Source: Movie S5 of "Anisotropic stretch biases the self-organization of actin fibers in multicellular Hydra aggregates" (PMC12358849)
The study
The authors dissociate Hydra vulgaris body columns into cells, re-aggregate them into balls that can regenerate whole animals, and follow the actin fibers. They perturb the tissue's topology, geometry or stretch and test what each does to the fibers.

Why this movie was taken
It belongs to the topology perturbations. A laser was used to puncture the tissue of an aggregate at about 21 hours post-aggregation (hpa), making a hole. The cells express LifeAct-GFP, which labels actin in the ectoderm (outer layer); shown in grey, brighter means more signal. The aggregate is mounted in 1% agarose and imaged live on a spinning-disk microscope; probably a maximum-intensity projection. Single panel. The printed clock runs from 21:00 to 59:50 hpa over 234 frames, so about 10 min per frame if evenly spaced. Scale bar 100 µm. Two concentric white circles drawn near the centre of the first frame probably mark the puncture site, but the caption does not say so.

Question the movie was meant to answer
Does a laser-made hole in the tissue affect the organization of the actin fibers, at the puncture site or elsewhere?

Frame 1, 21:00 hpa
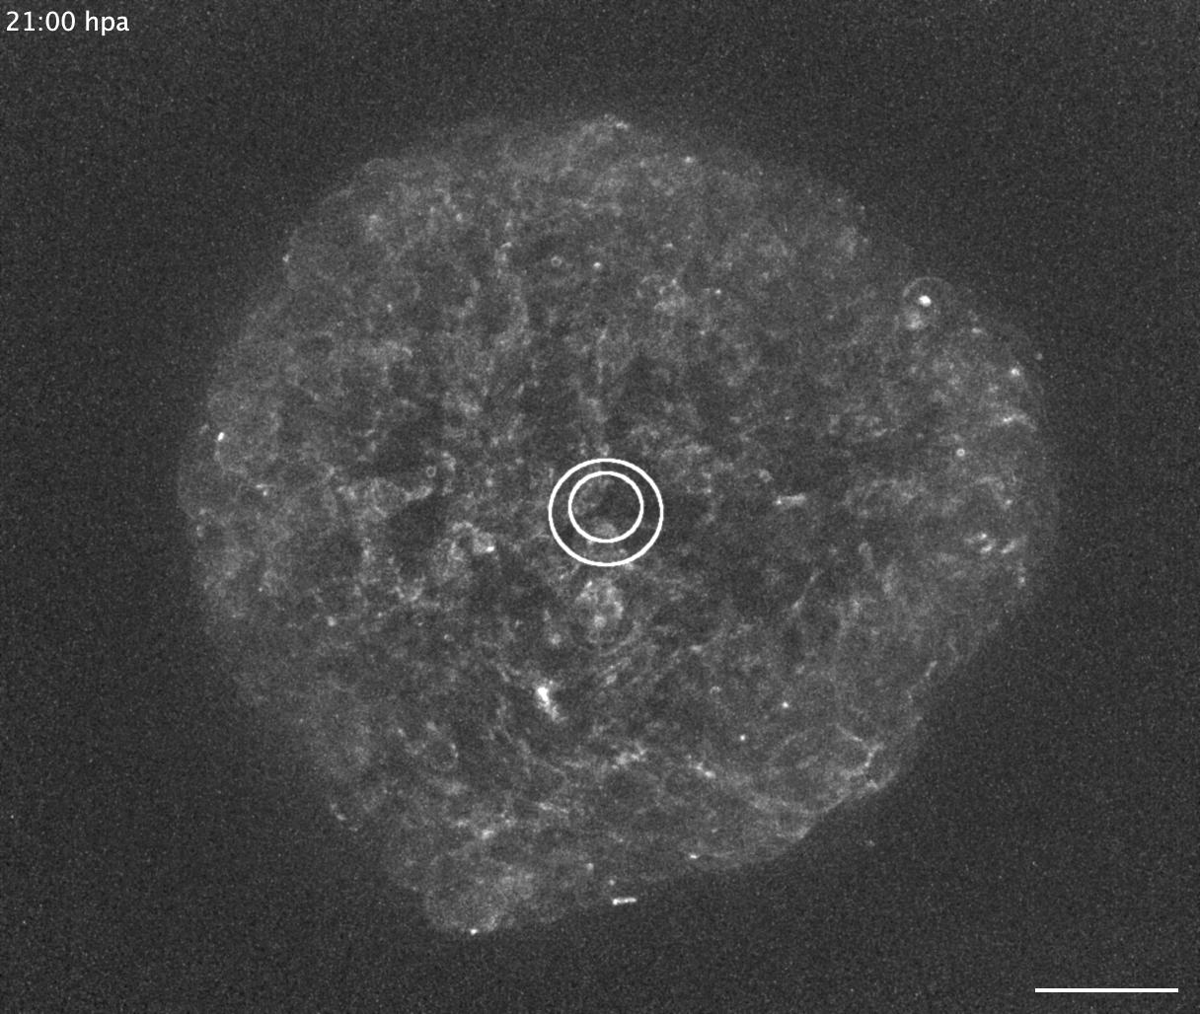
The aggregate is a ball of Hydra cells about 600 µm across, rebuilding an epithelium from scrambled tissue. In an intact Hydra, ectodermal epitheliomuscular cells carry contractile actin fibers, or myonemes, at their bases. These fibers line up from cell to cell along the body axis, while endodermal fibers run around it. Dissociation destroys that order, so the cells must sort into two layers, enclose a cavity and align new fibers without an inherited axis.

Fibers on a closed shell cannot all be parallel everywhere; they must leave point defects whose total charge is fixed by topology. A lasting hole adds an edge and changes that constraint, and it also releases tension locally. The experiment asks whether fibers then orient around the hole or reorganize farther away. The edge may be very brief, because natural rupture holes in regenerating Hydra spheroids typically reseal within about 10 minutes (PMC11925399).

At 21 hpa, the ectoderm shows little long-range order: LifeAct-GFP is patchy, with short, variously directed streaks and some faint curved strands below the circled site. Cortical actin probably contributes much of this signal. The circles enclose a dim patch, but similar patches occur elsewhere, so this frame does not establish an open hole or any fiber response to it.

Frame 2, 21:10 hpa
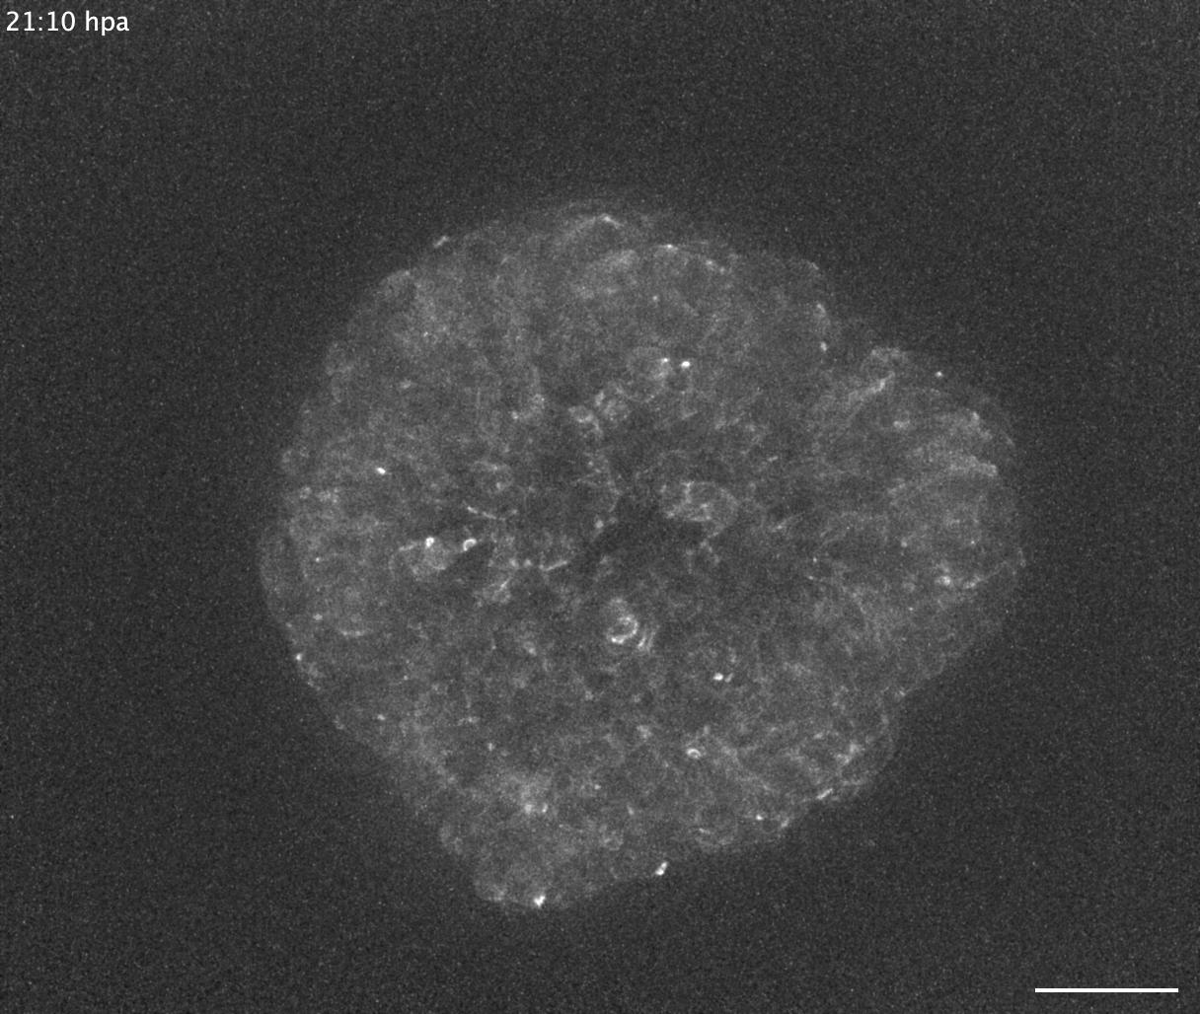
The aggregate has shrunk within ten minutes, from about 610 to 530 µm across, losing roughly a quarter of its projected area. That is too fast for growth or cell rearrangement to explain easily. The likeliest cause is that the puncture let fluid out of the internal cavity, so the stretched ectoderm recoiled. Wound-triggered contraction of the epitheliomuscular cells could add to this or produce it alone, and fluid loss is not visible here.

The shell shortens unevenly: its left and upper margins draw in most, a notch now separates the upper and right-hand lobes, and cells bulge along the margin, as expected of slackened tissue. A dark, slanting cleft lies close to the former circled site. It may be the wound, but a fold in the collapsed tissue would look similar.

LifeAct-GFP shows a few sharper short strands and cell outlines, but no ring or aligned fibers around the cleft. The shape change shifts existing actin, so these are not evidence of fiber reorganization.

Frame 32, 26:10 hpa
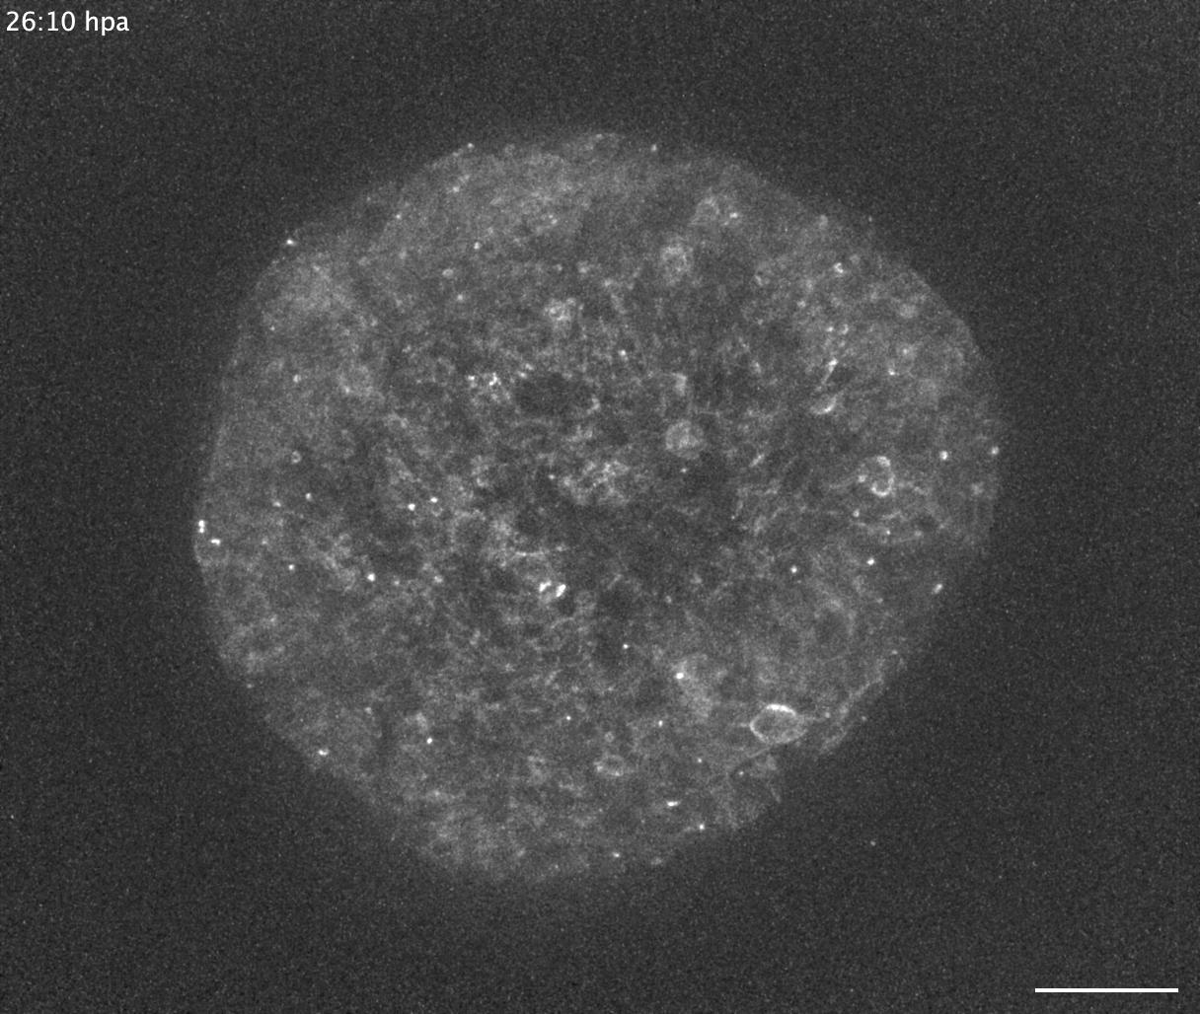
The aggregate resealed quickly and is refilling. The dark cleft was no longer visible by 21:20, and the lobes merged over the first hour, so the shell rounded up while its area stayed nearly constant. From about 23:40 it swelled steadily, gaining roughly 14% in projected area and reaching about 570 µm across, still short of its size before the puncture. In other Hydra spheroids, water pumped across the epithelium inflates a closed cavity, and rupture holes typically reseal within about 10 minutes (PMC11925399). The fast loss of the cleft fits such a closure, although a slack fold flattening out would look the same and the cavity is not visible.

Between 21:40 and 22:30 many compact LifeAct-GFP dots, some ring-like, spread over the ectoderm. They were not confined to the puncture, and an unpunctured aggregate in the same study produced them after a spontaneous collapse. They probably belong to slack tissue, perhaps as blebs or retrieved membrane, rather than to the wound.

A larger focus brightened by 22:50, roughly 80 µm from the cleft's earlier position. Short strands radiated from it by 23:40, and by 25:20 it had broken into spots. Cells drawing the wound shut could make this actin star, but so could a contracting or extruding cell.

No lasting ring or long-range alignment formed, so the hole's topological effect was probably brief.

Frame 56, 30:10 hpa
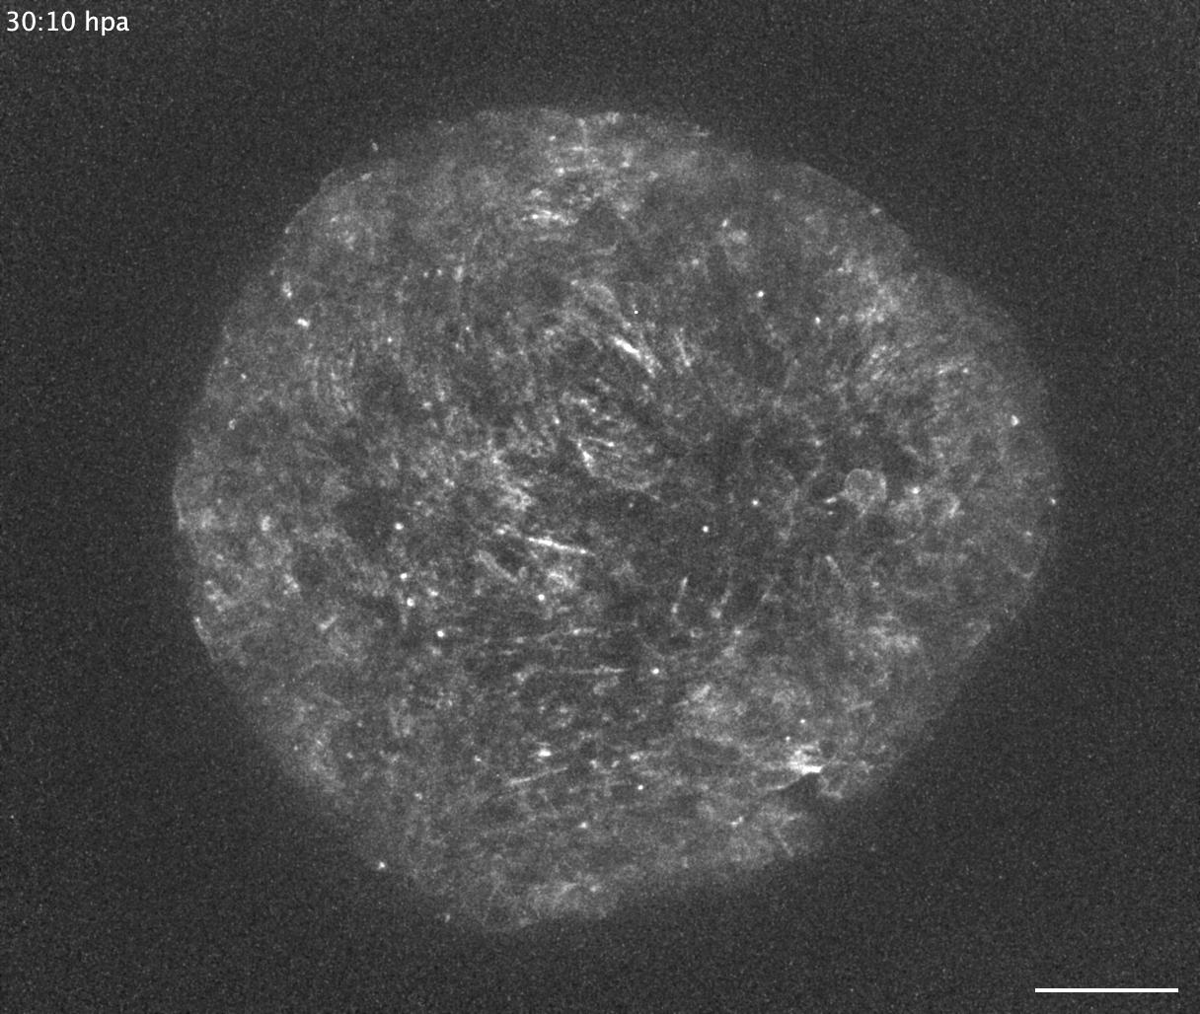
The ectodermal cells are now assembling actin fibers that line up with those of their neighbours. Until about 28:10 LifeAct-GFP still showed mostly mesh and scattered streaks. From 28:30 to 28:50 it resolved into patches of parallel strands, which are longer and brighter by 30:10. Coordination across several cell widths suggests young myonemes rather than cortical actin.

Order is regional: fibers run obliquely above the centre and side to side below it. Around a dim patch just off-centre, several sets point roughly inward. This could be an emerging aster-like defect, but its pattern is incomplete, and cells have moved too much to tie it to the puncture.

At the margin, an actin ring 30–40 µm wide persisted for hours beside an indentation that was already visible before the puncture. At 30:00 it condensed abruptly into a bright clump, then broke up, while the indentation beside it deepened. A contracting or extruding cell could do this, perhaps drawing in a fold.

Meanwhile the aggregate swelled without collapsing, gaining about 17% in projected area and regaining its pre-puncture width. That strengthens the case for a resealed, inflating shell. Stretch preceded visible alignment and may promote it, though maturation with age would fit equally well.

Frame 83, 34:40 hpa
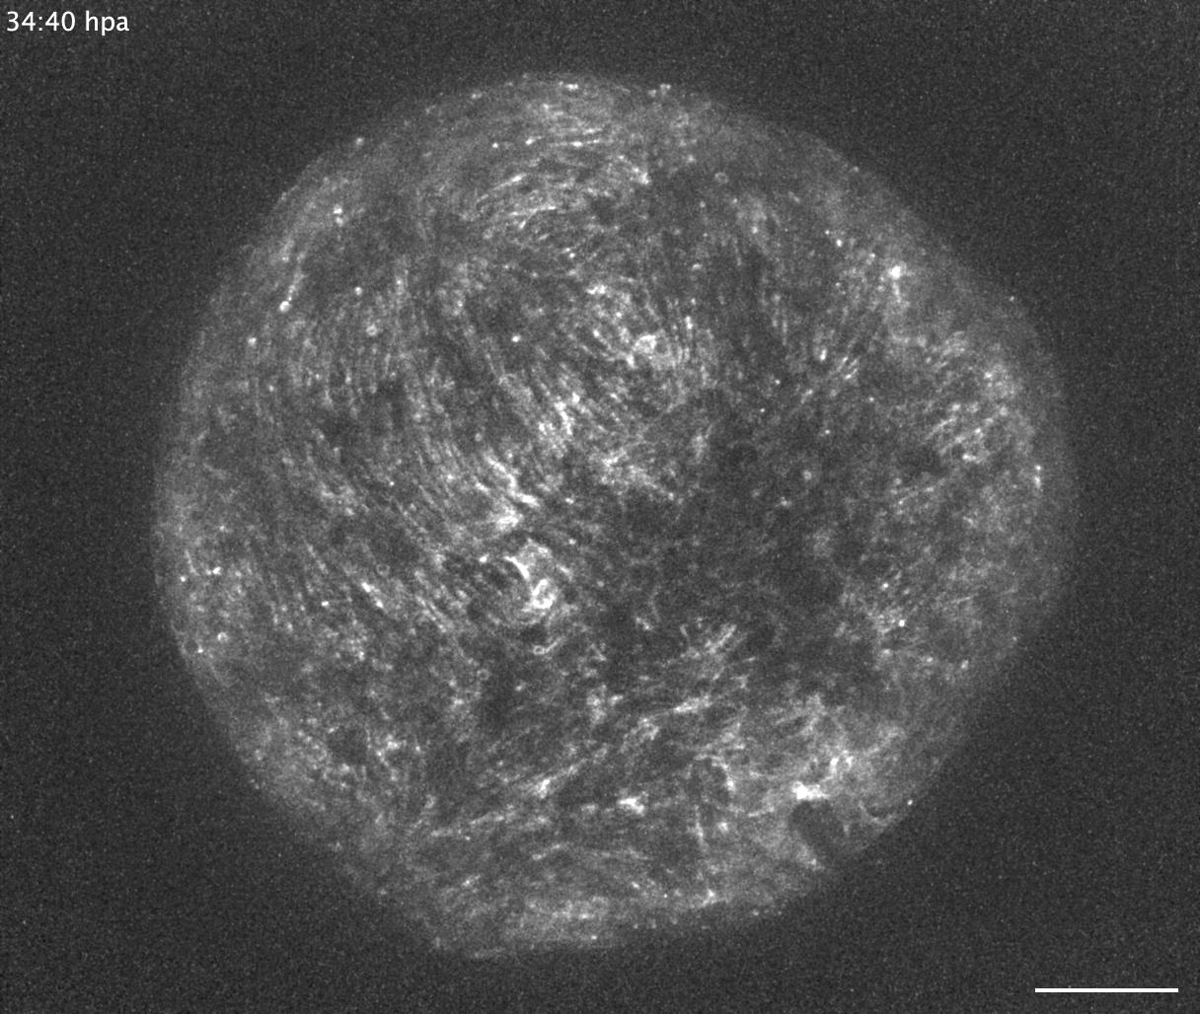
The young myonemes have joined into the first long-range array. By 31:40 parallel strands covered much of the upper-left ectoderm, and by 33:10 they formed a nearly continuous sheet that now sweeps in a shallow arc across many cell widths. Neighbouring cells are probably aligning by mechanical coupling through their junctions, with local patches merging as they meet.

Order remains incomplete. The off-centre dim patch is now a fiber-poor area well over 100 µm wide, carrying only fine mesh, while fibers to its left, above and below point roughly toward it. This supports an aster-like arrangement, but with a broad disordered core rather than a point defect. Beside it, strands curved around a small swirl at 33:10, which has since become a bright, tangled focus, possibly a second defect or a local contraction. Neither can be traced to the puncture.

The aggregate gained roughly another 10% in projected area without visible collapse, so alignment and stretch still advance together and cannot be separated here.

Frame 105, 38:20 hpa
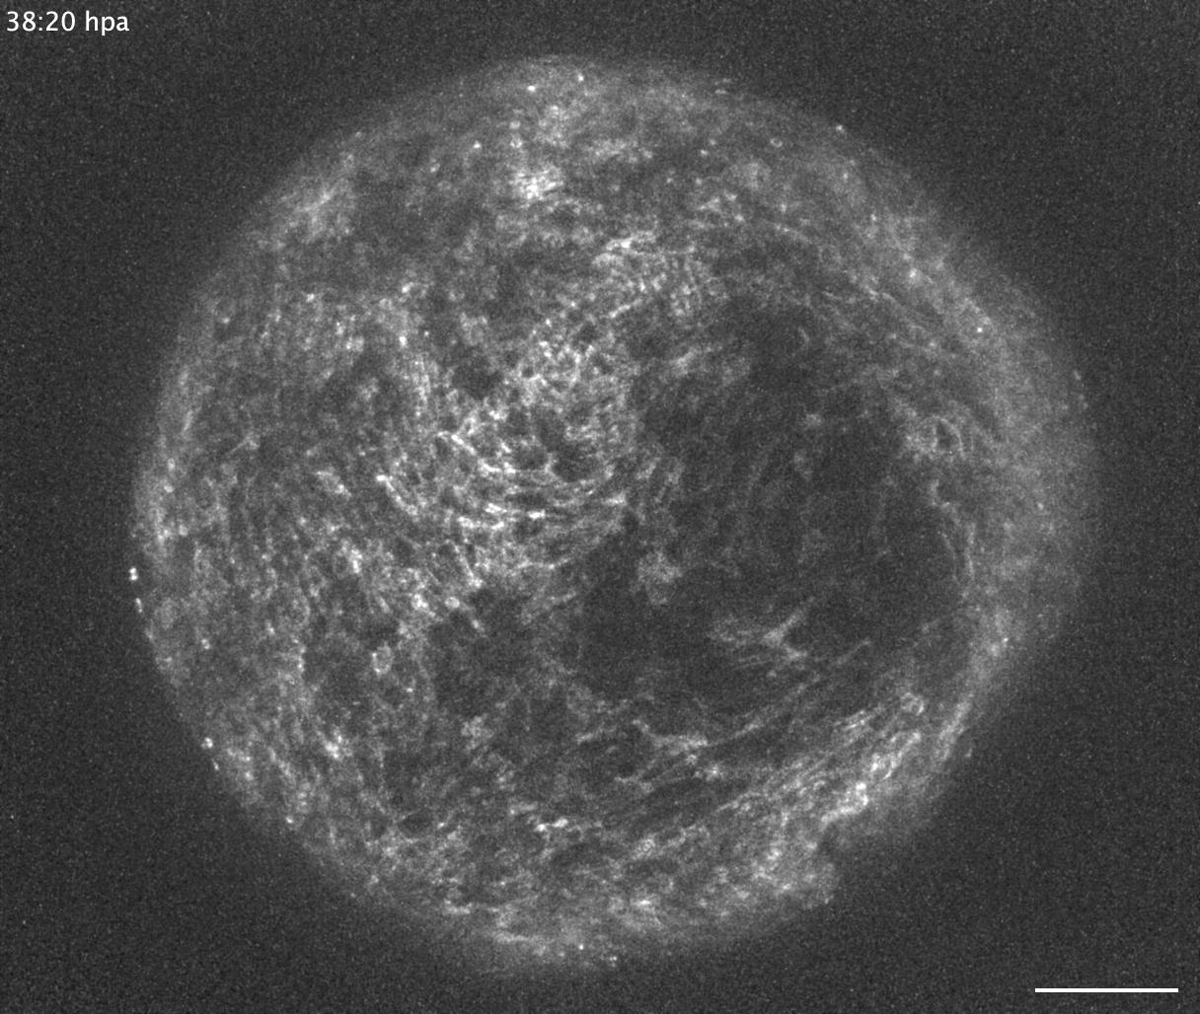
The ectoderm has abruptly stretched at its fiber-poor area, probably because the myonemes around it contracted. For most of this interval the aggregate gained about 8% in projected area while the fiber-poor area, with only faint mesh and a few isolated, branching strands, changed little. Between 38:10 and 38:20 that area grew by more than half, to about 290 × 220 µm, although the shell's outline kept the same size. Slow filling cannot explain so sudden and local a change. The dense fiber patch beside it compacted into short arcs and coarse mesh, and the remaining strands came to lie along the stretched rim.

In regenerating Hydra fragments, transient contraction of ectodermal fibers compresses ordered regions and stretches cells at gaps in the fiber pattern within minutes (PMC11925399). The same process would fit here. Tissue doming out of the imaged depth could exaggerate the dimming.

Parallel fibers in the upper-left sheet were still clear at 38:00, and some above the gap still pointed toward it. Their loss within twenty minutes is therefore better read as distortion than as disassembly, and it does not test the aster reading.

A wide opening would be expected to deflate the shell, so this is probably intact tissue, not the reopened puncture.

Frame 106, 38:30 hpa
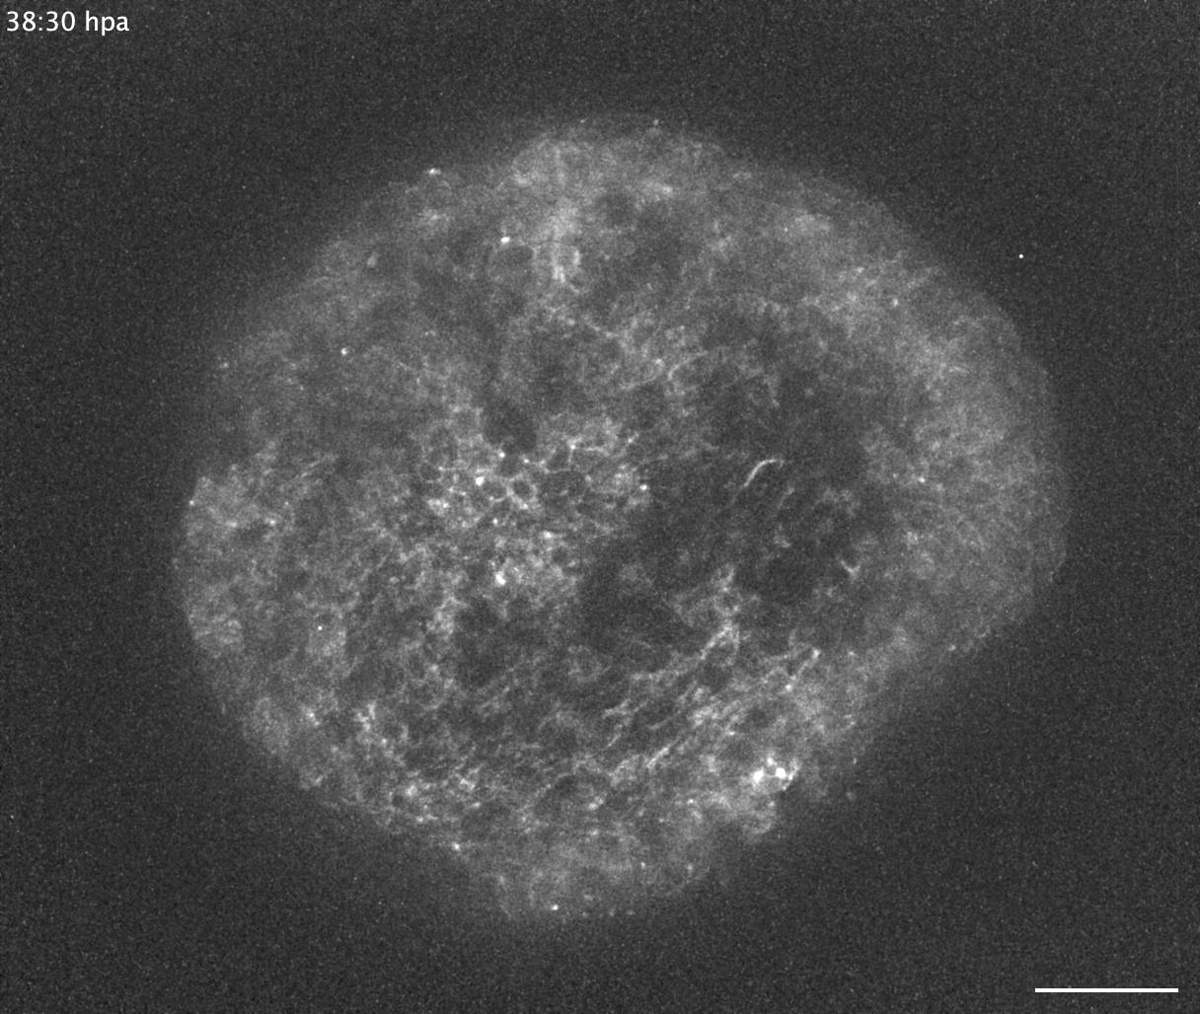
The shell has abruptly deflated, probably because the contraction seen ten minutes earlier added to the fluid pressure and tore the stretched tissue. The aggregate shrank from about 675 × 645 to 625 × 570 µm, losing just over a fifth of its projected area in ten minutes after hours of swelling. In regenerating Hydra fragments, ruptures form when large fiber contractions act on an already inflated spheroid, and they open at focus points of the fiber pattern, never in ordered regions (PMC11925399). Contraction alone, without fluid loss, could look similar; rapid rebound would favor it, slow refilling a leak.

The fiber-poor area has contracted with the shell, supporting stretched, intact tissue before the collapse. It may have been the weak point, but no opening is visible. A compact LifeAct-GFP focus has brightened beside a marginal notch that was already present, possibly a rupture edge or local contraction.

Beside the fiber-poor area, honeycomb cell outlines replace short arcs, while strands persist along its lower rim. Slack or buckled fibers, or a shift in imaged depth, explain this better than myoneme disassembly within ten minutes.

